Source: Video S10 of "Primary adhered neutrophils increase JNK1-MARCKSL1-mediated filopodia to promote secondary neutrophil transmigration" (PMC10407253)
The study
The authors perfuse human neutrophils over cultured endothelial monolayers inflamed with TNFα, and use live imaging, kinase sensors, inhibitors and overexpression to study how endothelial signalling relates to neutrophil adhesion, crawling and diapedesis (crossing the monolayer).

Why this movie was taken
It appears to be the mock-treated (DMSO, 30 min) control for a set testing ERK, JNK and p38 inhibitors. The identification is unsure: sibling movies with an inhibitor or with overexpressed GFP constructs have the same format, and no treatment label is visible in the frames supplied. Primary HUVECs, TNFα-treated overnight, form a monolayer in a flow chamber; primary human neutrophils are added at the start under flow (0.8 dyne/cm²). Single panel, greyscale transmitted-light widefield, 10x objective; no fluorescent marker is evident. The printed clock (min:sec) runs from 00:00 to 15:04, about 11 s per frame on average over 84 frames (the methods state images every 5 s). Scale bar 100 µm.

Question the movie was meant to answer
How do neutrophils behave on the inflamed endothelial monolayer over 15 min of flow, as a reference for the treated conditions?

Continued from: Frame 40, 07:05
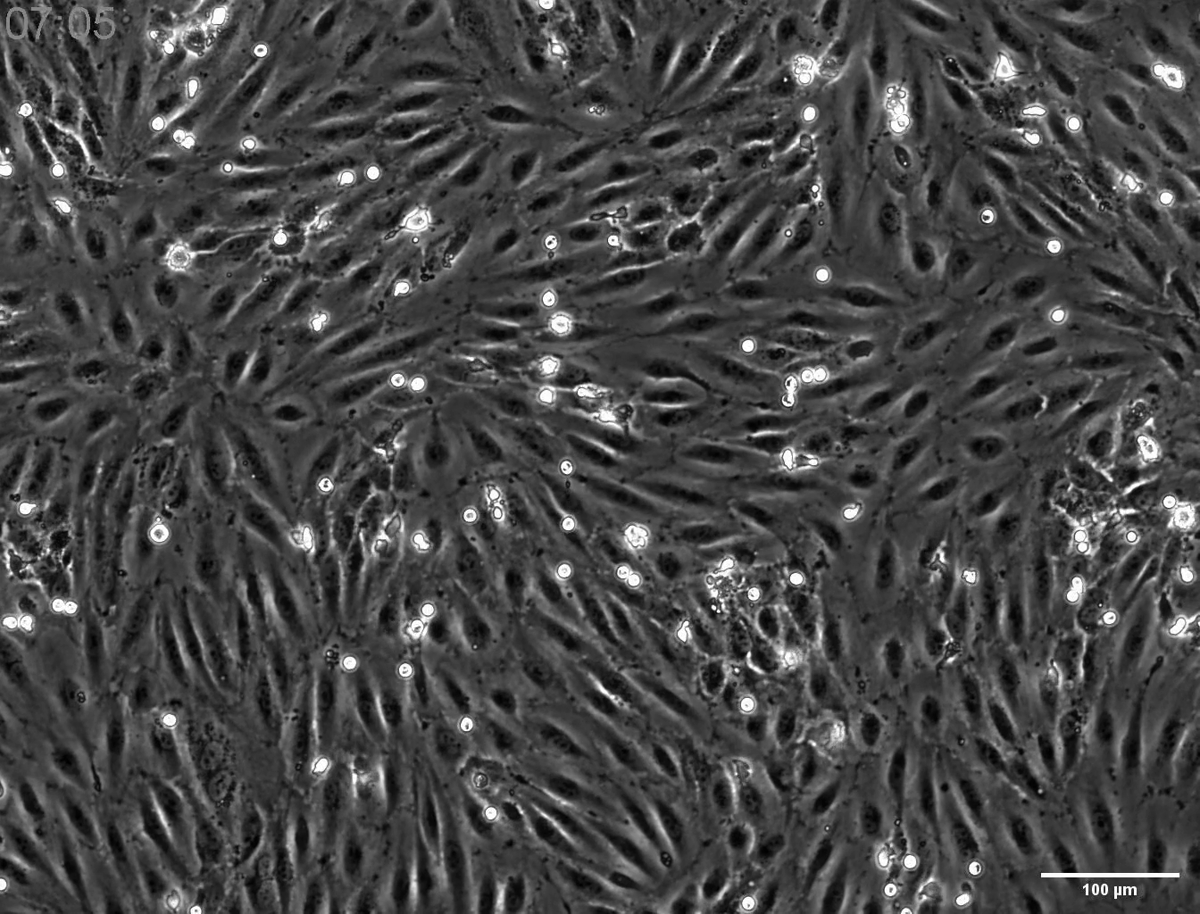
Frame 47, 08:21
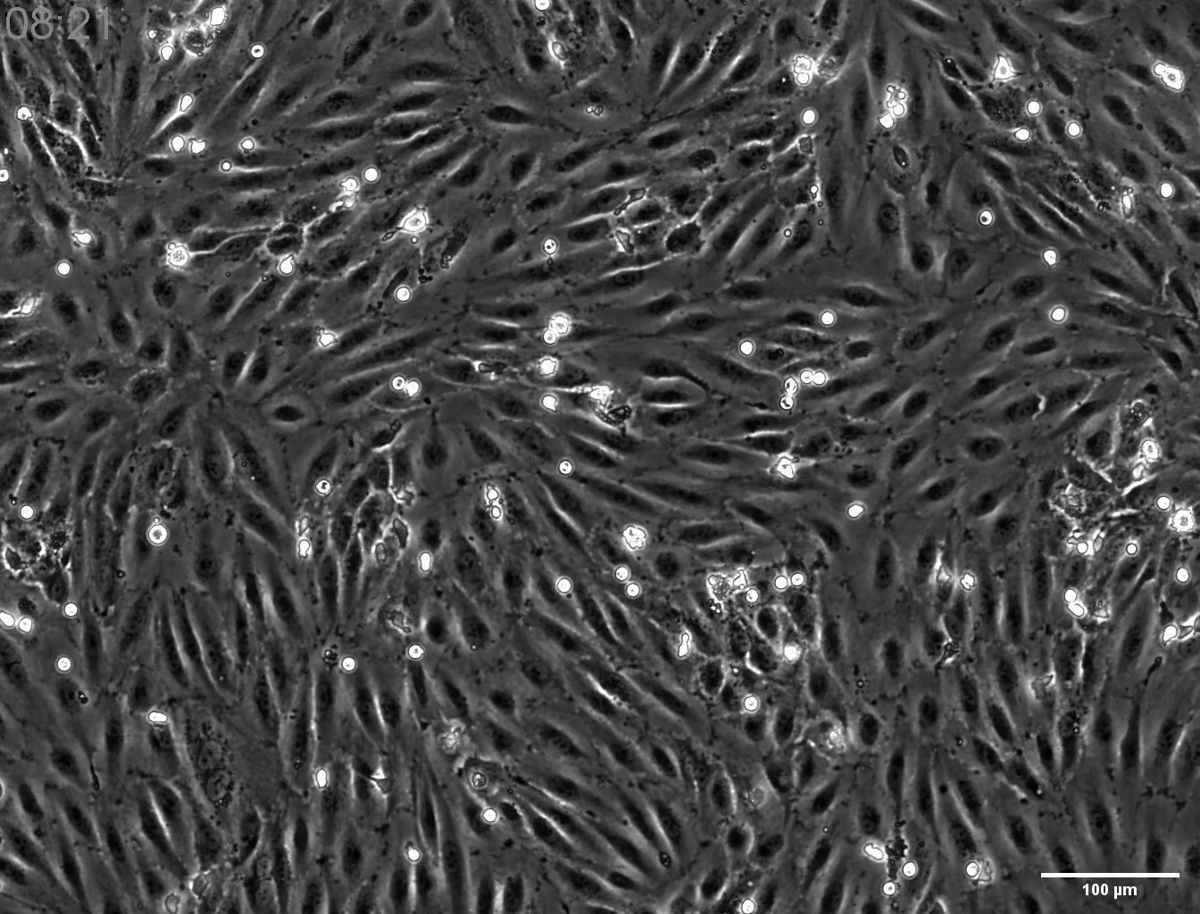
The inflamed endothelium is now turning more of its held neutrophils into crawling cells, while weak contacts still wash out and bright round cells fall to roughly 75–85. One neutrophil shows the switch: it slips about 25 µm downstream, mostly within 11 s (about 2 µm/s), then stops and creeps 5–8 µm back upstream over the next 55 s. Flow cannot do that, so rolling has probably given way to actin-driven crawling on β2 integrins. In similar assays about half of long crawls go against the flow, which needs endothelial ICAM-2 (PMC10503216). A pear-shaped neighbour covers about 25 µm obliquely downstream at 0.3 µm/s, and an irregular one about 13 µm. Another elongates, then rounds up, so polarisation can reverse.

Flat, dark, lobed forms with thin bright rims, as expected of neutrophils beneath the sheet, now lie in many places. Some sit beside remnants, but others lie along endothelial borders far from any, in the main cluster and in the sheet downstream, so damage is not required for an exit. Retracting endothelium or spreading on top remains possible for single cells. Fresh round cells still arrive, so steps overlap. No obvious persistent gap opens.

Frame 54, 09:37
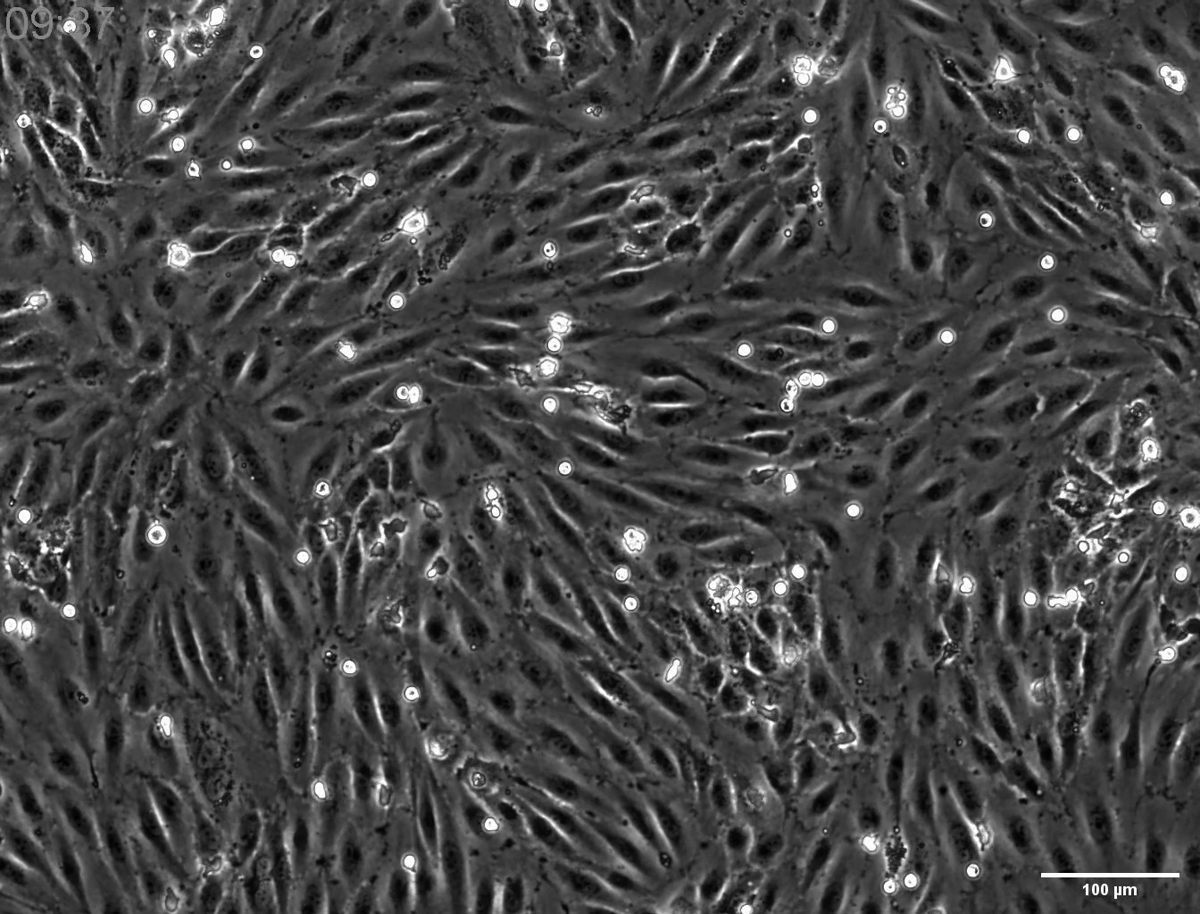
The inflamed endothelium is probably passing more neutrophils beneath itself while still capturing new ones. In the main cluster, a bright compound body resolves by 09:05 into a flat, dark, lobed cell with a thin bright rim beside a bright teardrop-shaped neutrophil, as expected if one cell crosses while its partner stays on top. On the lower side, another dark, lobed form separates from a round cell and ends roughly 20 µm upstream. Flow cannot carry it there, so active migration is likely, although tight spreading on top remains possible. A third bright body darkens in place beside a neutrophil that stays round.

One newcomer shows capture clearly: it rolls about 70 µm in 11 s (6 µm/s), creeps about 5 µm more, then holds for over 30 s, fitting a switch from selectins to β2 integrins. Another visible at 09:05 is gone 11 s later. Bright round cells fall to roughly 65–75 through crossing and washout, yet no persistent gap opens in the sheet.

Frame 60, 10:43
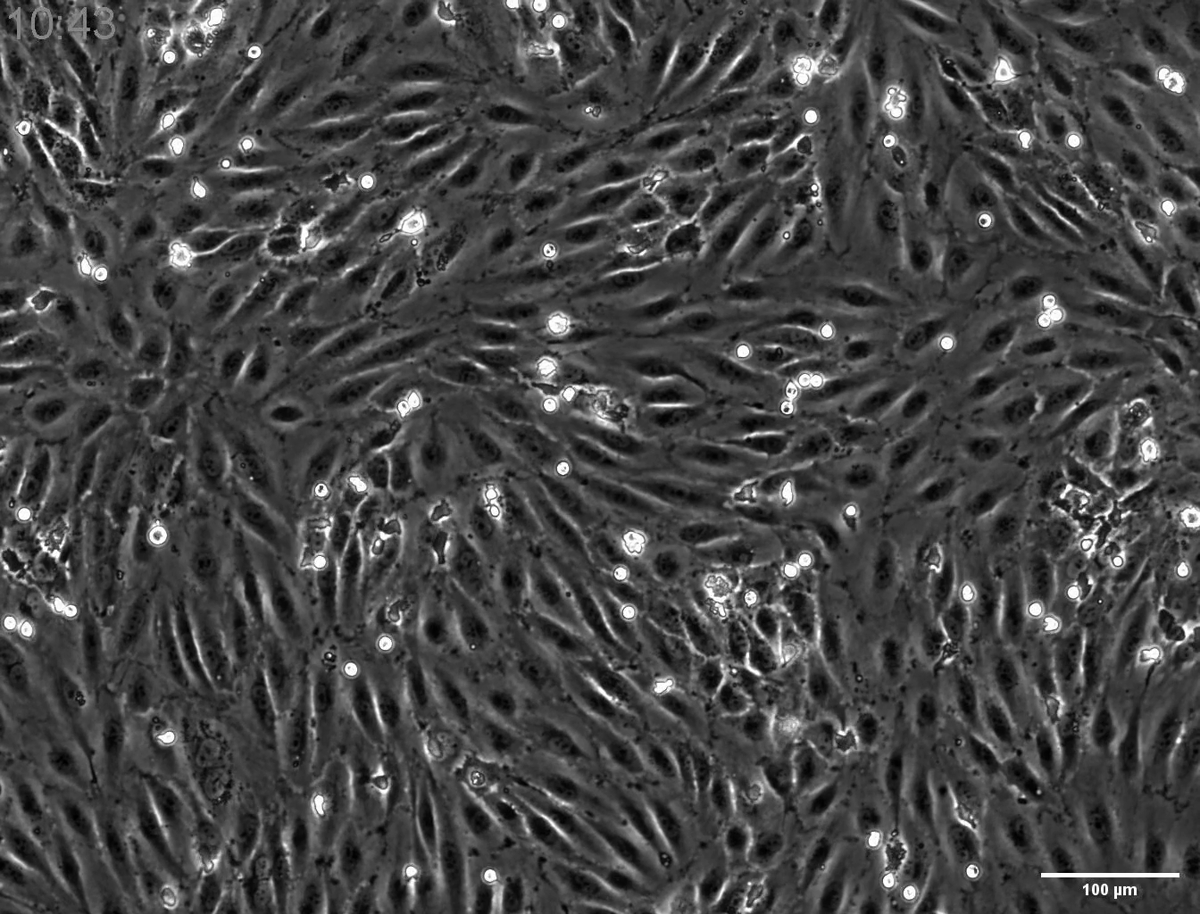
The inflamed endothelium now gives another clear example of a neutrophil probably crossing. In the cluster of dark, lobed cells, a round, bright body at 09:26 is part dark, with a bright tail, at 09:37 and a flat, dark, waisted form by 09:59. It then lengthens and ends roughly 10 µm upstream. Losing its halo within about 35 s and then moving against the flow fit passage through the sheet followed by active crawling beneath it, at a pace like the earlier cases, although tight spreading on top remains possible. Other dark bodies keep reshaping, and one travels about 15 µm.

Crossing is not the only outcome of polarisation: an elongated neutrophil moves about 13 µm downstream (0.2 µm/s), reorienting but staying bright, so it probably crawls on the surface through β2 integrins. Elsewhere, a round cell closes steadily on a held neighbour, covering about 30 µm at 0.4–0.5 µm/s, as slow rolling or crawling would. Fresh arrivals continue, yet bright round cells fall to roughly 60, and the sheet shows no persistent gap.

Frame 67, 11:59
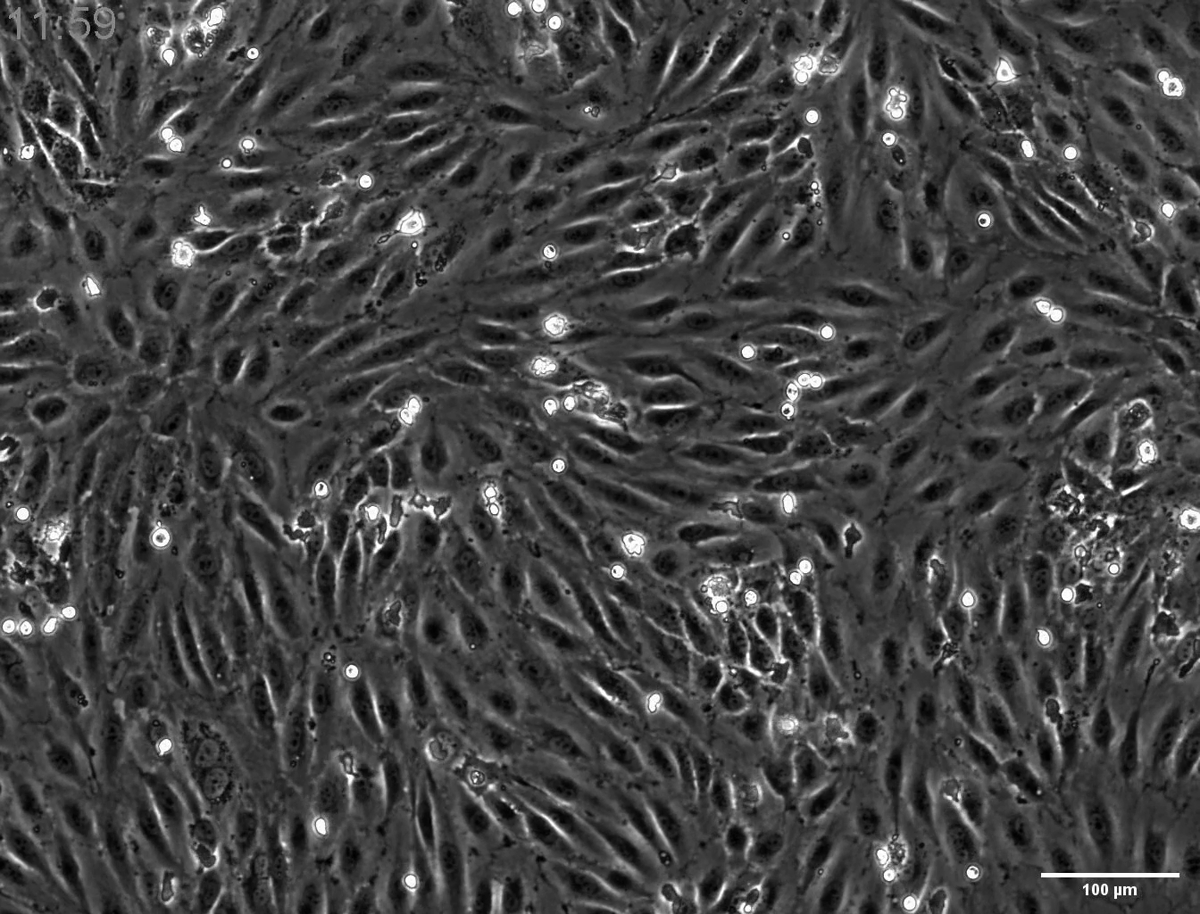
The inflamed endothelium probably passes another neutrophil, this time with the stages visible and far from any dense patch. One well-isolated cell is, at 10:43, a round, bright cap with a dark foot spreading from beneath it; by 11:04 the cap has shrunk to a small bright spot, and by 11:15 only a flat, dark body with a thin rim remains, about 17 µm downstream by 11:59. A shrinking cap over a growing dark foot is what passage from the upper to the lower side should look like, and is harder to explain by spreading on top.

In the central dark-cell cluster, neutrophils converge along endothelial borders. Dark bodies reshape into a row across the flow, one seeming to come 15–20 µm from downstream, while a bright cell creeps about 25 µm toward them (0.3 µm/s). Several cells may be using a shared weak junction or following a local chemoattractant, but neither can be seen.

Attachment strength still separates partners: in one pair, the round cell slips about 13 µm downstream and is gone by 11:15, whereas its irregular neighbour stays bound and creeps about 15 µm, probably crawling on β2 integrins. Bright cells fall to roughly 50–55 through crossing and washout, without an obvious persistent gap.

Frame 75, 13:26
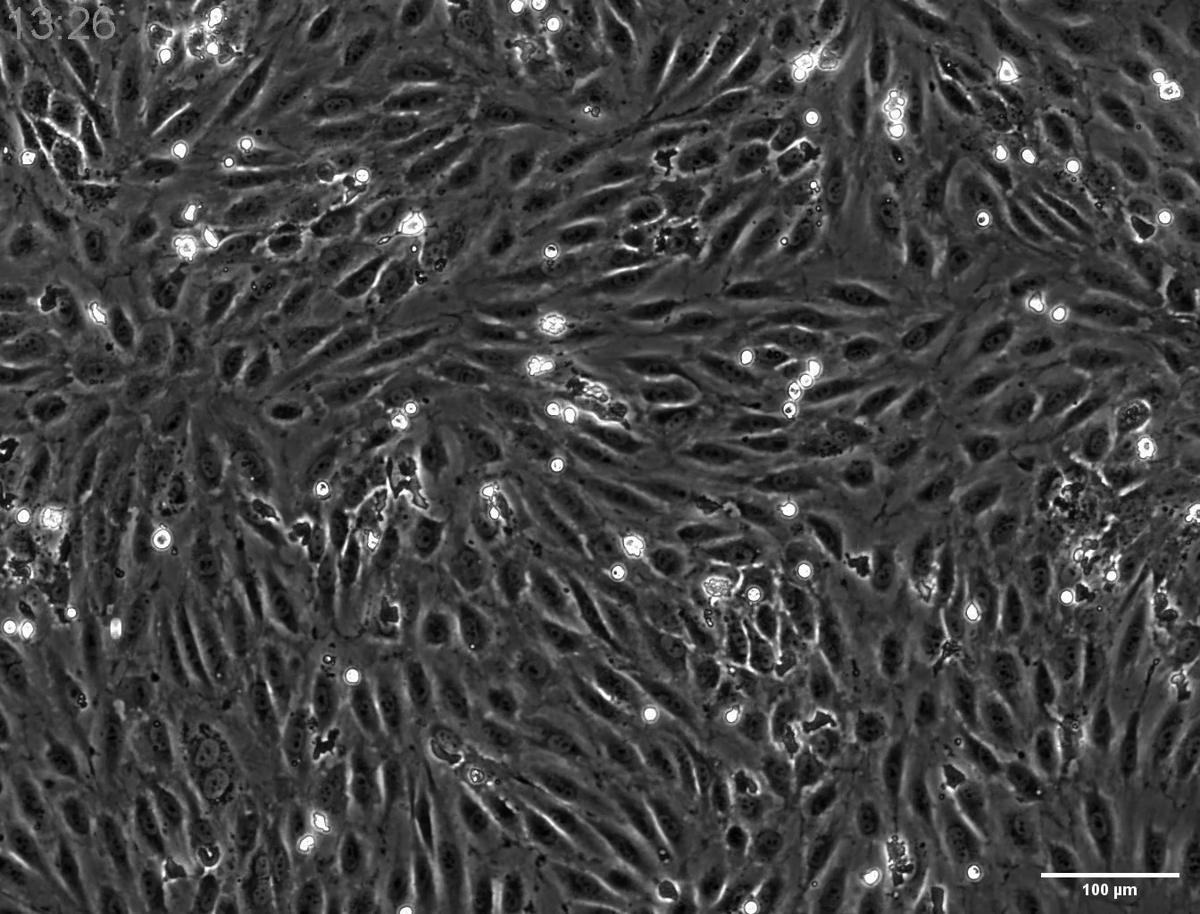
The inflamed endothelium probably now holds more neutrophils beneath it, and these remain active rather than simply accumulating. Several bright-rimmed bodies become flat, dark, lobed forms in scattered places, including one well outside the main dark cluster. This fits completed crossing and flattening under the sheet, although tight spreading on top, or a slight focus change dimming the rims, remains possible.

The central row of dark cells does not stay fixed: its bodies reshape into a tall, lobed mass roughly 15 µm upstream, mainly from 12:43 onward. Elsewhere, a dark cell moves about 18 µm downstream (0.2 µm/s). Their opposite directions fit actin-driven migration better than drag.

On the surface, a bright neutrophil lengthens and creeps about 20 µm obliquely downstream at a similar speed, probably on β2 integrins. Weak contacts still fail: a teardrop-shaped cell held until 13:15 is gone 11 s later. A short, bright streak shows another still rolling, so early and late steps coexist. Bright cells change little in number, and no clear persistent gap opens.

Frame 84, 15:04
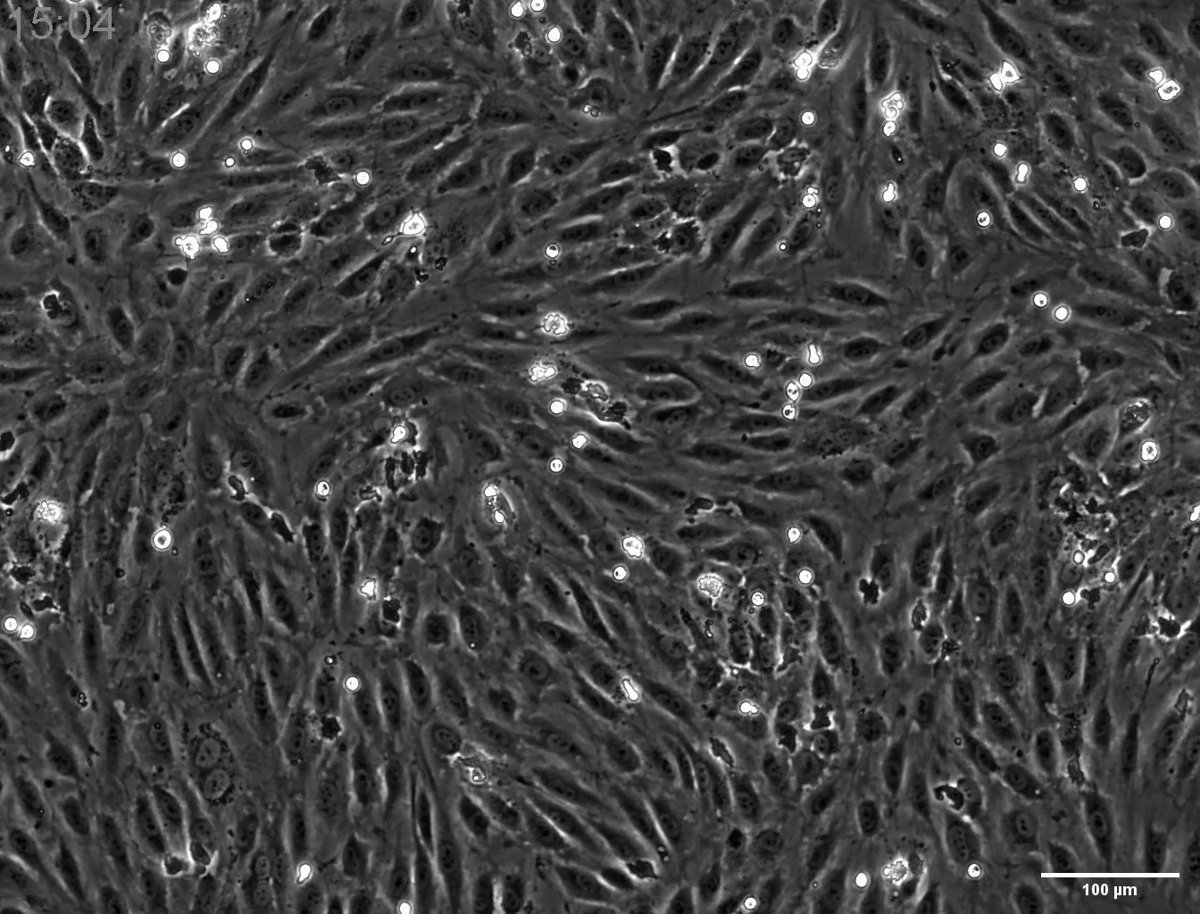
The inflamed endothelium ends the run in slow, asynchronous migration, with bright neutrophils steady at roughly 50–55 and about 30–35 flat, dark, lobed bodies spread across the sheet. One round cell elongates and travels about 23 µm obliquely upstream in 98 s (0.2 µm/s), which drag cannot explain, so this is strong evidence for crawling, probably on β2 integrins. Another creeps about 20 µm downstream at a similar speed, while several nearby neutrophils stay round and nearly fixed.

Even long-held contacts can fail: one neutrophil apparently slips about 45 µm in 11 s (4 µm/s), holds briefly, then is gone.

The central dark mass resolves into several lobed bodies, and dark cells elsewhere keep changing shape, consistent with neutrophils moving beneath the sheet, although spreading on top is not excluded for each. They lie no closer to granular remnants than the sheet does on average, so by now remnants do not mark where they gather. Bright borders fade in some patches, through junction changes or slight defocus.

Overall, the sheet captured rapidly, began passing neutrophils by about 03:38, peaked in bright cells between then and 03:59, then lost them through washout and probable crossing without visibly opening persistent gaps.

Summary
The TNFα-inflamed endothelium captures neutrophils from flow, sorts them by adhesion strength, and starts letting some through within about two minutes. The sheet begins closed (00:00); neutrophils first appear at 01:27. Bright, round cells rise at one to two per second, reach about 95–100 by 02:54 and peak near 130–140 at 03:38–03:59. Many roll at 1–6 µm/s, presumably on selectins, and wash out, while others hold against flow, presumably through activated β2 integrins.

The first probable crossing runs from 03:27 to 03:38: a held neutrophil's bright disc shrinks and a flat, lobed body remains in its place. Another follows by 03:48, and several by 05:05. These dark bodies crawl at 0.2–0.4 µm/s, often across or against the flow, which drag cannot explain. Cells still on top elongate and crawl at similar speeds. By 15:04 about 30–35 dark, lobed bodies are scattered widely and bright cells have fallen to 50–55, so crossing and washout both contribute. No persistent gap opens visibly, so passage is probably transient and well resealed.

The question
The movie answers much of it. On this monolayer, neutrophils are captured quickly, exchange heavily, then crawl and probably cross within 15 minutes, with crossing overlapping capture rather than following it. Capture is clear from 02:54 and 03:59; the stages of crossing show best at 03:27–03:38 and 10:43–11:15, when a bright cap shrinks over or into a spreading dark cell. Similar work reads white, round neutrophils as above the endothelium and black, spread ones as beneath (PMC10503216). Crossing remains inferred for each cell, because there is no depth or junction marker and sharpness falls slightly late. Counts are approximate and dark bodies are hard to separate, so the fraction crossing is not measured. The frames do not confirm DMSO treatment, and one run shows neither variability nor any kinase effect.

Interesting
1. Some arrested neutrophils never progress. A few round, bright cells occupy almost the same spots from 03:59 through 08:21 to 15:04, while others cross within a minute or two of arrest. They may be poorly activated, or lack a local chemokine or exit cue. Persistence is fairly certain, identity across gaps less so. Test: track every frame with β2-integrin activation and viability reporters.

2. Damaged patches do not obviously govern exit. Dark bodies at 15:04 lie about as far from granular remnants as the sheet does on average (medians 68 and 64 µm), although they may have crawled since crossing, and isolated cells crossed at 03:38 and 11:15. Elsewhere, neutrophils prefer junctional membrane protrusions and reuse the same exits (PMC8437435), which could explain the dark-cell clusters here. Confidence is moderate for the distances, low for the cause. Test: map crossing sites with membrane and VE-cadherin markers.

3. Neutrophil groups form readily but break up often, so neighbour contact may aid capture without securing arrest. Confidence is moderate for turnover, low for mechanism. Test: block L-selectin or PSGL-1 and compare arrest lifetimes of single and touching cells.

